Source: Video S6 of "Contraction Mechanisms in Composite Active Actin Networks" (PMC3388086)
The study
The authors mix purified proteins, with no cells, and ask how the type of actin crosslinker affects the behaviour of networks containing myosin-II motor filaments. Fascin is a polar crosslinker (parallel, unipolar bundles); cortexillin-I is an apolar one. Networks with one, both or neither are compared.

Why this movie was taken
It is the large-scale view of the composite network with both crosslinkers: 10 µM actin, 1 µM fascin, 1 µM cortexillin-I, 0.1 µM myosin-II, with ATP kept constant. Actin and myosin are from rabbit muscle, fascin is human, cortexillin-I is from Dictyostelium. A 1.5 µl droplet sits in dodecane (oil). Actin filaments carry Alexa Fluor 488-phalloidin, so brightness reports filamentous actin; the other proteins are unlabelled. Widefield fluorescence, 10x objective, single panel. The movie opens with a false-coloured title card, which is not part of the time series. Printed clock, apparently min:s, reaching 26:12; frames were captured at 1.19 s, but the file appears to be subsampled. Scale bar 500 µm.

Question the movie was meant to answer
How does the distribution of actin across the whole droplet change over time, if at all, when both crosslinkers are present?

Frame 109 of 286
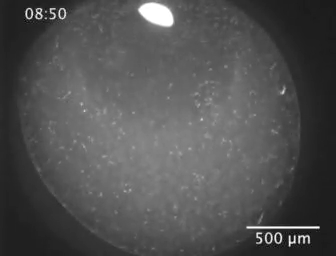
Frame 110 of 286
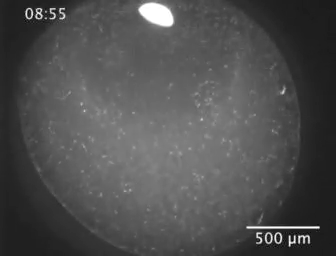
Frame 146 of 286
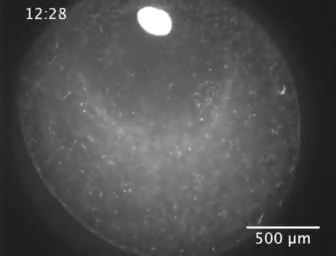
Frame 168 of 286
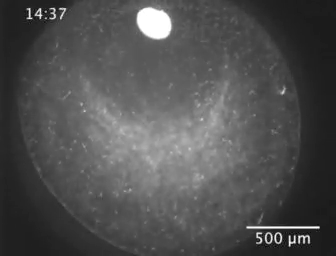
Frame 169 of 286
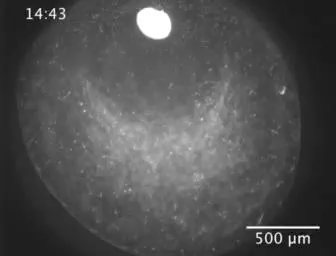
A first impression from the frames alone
The stalled body leaves the rim and rounds up as the second network starts to strengthen. Seen: after minutes of near stillness the body advances into the droplet and changes from a tilted lens to a rounder outline, mostly between 10:12 and 12:28, while the arc gains contrast. No strand joins them and the surface specks do not shift. Inference: faint links below detection, flow driven by the second contraction, or release and turning of a lens-shaped body could each explain it. The shared timing of two separated structures is unexplained, but it is a single coincidence. The body later nearly stops while the arc keeps contracting, which weighs against a simple continuous pull.

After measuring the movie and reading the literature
Collapsed actin clump shifts as second network contracts
In one droplet, about half a minute after a second actin network began to contract in the interior, the clump left by the first contraction moved inward from the droplet edge and changed from a lens to a rounder outline; whether the second network caused this is untested.

The cause of this event cannot be tested here: it is one event in one droplet (0 of 4 other movies show it, none a replicate), with no cutting experiment and no view in depth.

What is seen is solid. The droplet's actin first collapses into a dense body, which reaches the rim and looks like a tilted lens. After a one-minute pause the body shifts 54 µm inward by frame 155 and 79 µm by the end, while surface specks stay fixed to about 0.1 px. The interior arc begins to strengthen at 10.06 min by contrast or 10.24 by texture; the body follows at 10.57. The first reader's refuting case, body clearly first, is not met.

The move is smaller than it looks. The rim-side edge withdraws only about 7 px while the inner edge advances about 20, and the long axis stays constant. At each position the axis ratio closely matches that on the outward journey, as expected for a body sliding or tilting along a curved wall. But the only other rim lens, in the cortexillin-only droplet, grew rounder while edging outward. So retracing holds in 1 of 2 lenses, and swelling may contribute.

The link to the second network is weaker than the timing suggests. The lead is real, and a chance match this close has a probability near 5%, calculated after the fact. Yet gel beside the body dims only after the body has started to move. Earlier, the body moved outward while arc contrast rose, and crept inward while it was flat. Later the body slows while the arc keeps strengthening, and its heading misses the arc. No moving gel was detected between them, but an injected test pattern shows that faint gel would be missed. I put a triggered release at 40% and independent failure of rim attachments at 35%.

The paper reports the second contraction, not the body's response; its overlays skip the lens stage and its area plots stop at 600 s or merge the two regions. Figs 5, 6 and S5 add nothing on it. The nearest work, in extract droplets, already shows edge bridges and inward waves competing over a cluster, with laser cuts. What remains new is this single purified-protein instance and its timing. Replicate composite droplets, side-on imaging and cutting between the masses would decide it.

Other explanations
1. Coincidence: last rim attachments fail and the body relaxes by gravity or elasticity. For: inward creep from 5:47 while the arc was flat; decaying transient; strands tied body to rim earlier; gel beside the body dims after, not before. Against: both were flat for a minute and started within half a minute. About 35%.
2. Sustained pull by faint linking gel. For: arc first; between frames 200 and 285 texture at y=84-102 moves 3-5 px towards the arc. Against: the body moves about 1 px then, decelerates while the arc strengthens, and heads down-left while the arc lies down-right; no moving texture between them in frames 122-140. Sensitivity: an injected texture moving 5 px down is mostly recovered at an SD of 5-8 grey levels, read as smaller motion at 2-3, and missed at 1. Faint links are therefore not excluded. About 15% as sole cause.
3. Flow driven by the second contraction: no tracers, untested; a form of the trigger.
4. Swelling. S1's lens grows from 555 to 650 px area over 4.5 min with no arc. It may add to the rounding but does not explain the abrupt shift.
5. Drift, threshold or codec: under 5%.

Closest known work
- Nearest: PMC7295813 (Sakamoto 2020, passages opened). In extract droplets, contracting waves push a cluster to the centre while actomyosin bridges pull it to the edge; cutting the bridges lets it move back. Same: edge-held cluster, later contraction, inward release. Differs: Xenopus extract, far smaller droplets, repeated waves with turnover, and a causal laser test.
- PMC7173961 (Ierushalmi 2020, passages opened): centring by drag from a contracting network, edge attachment decentres. Differs in turnover and scale.
- PMC3388086 (source, opened): same droplet; second contraction reported, body response not.
- PMC5067607 and PMC3162599: abstract openings only.
What is left as new: in 1 purified droplet, a collapsed first gel moves inward and re-rounds 20-30 s after a separate second gel starts to contract. The mechanism is not new and not shown here.

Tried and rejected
- Drift, threshold and the brightness step as causes: rejected.
- Linking gel: none seen, but the sensitivity test shows faint gel would be missed.
- Retrace in S1: not found; weakens the geometric reading.
- Withdrawal of gel beside the body as a preceding trigger: not supported, it starts after the body moves.
- Displacement aimed at the arc: no.
- S1 as a release control: ends too early.
- S2: frames viewed; stays uncontracted but grows a fine mottle (texture 0.65 to 1.45).
- A check script failed; rerun as a check.

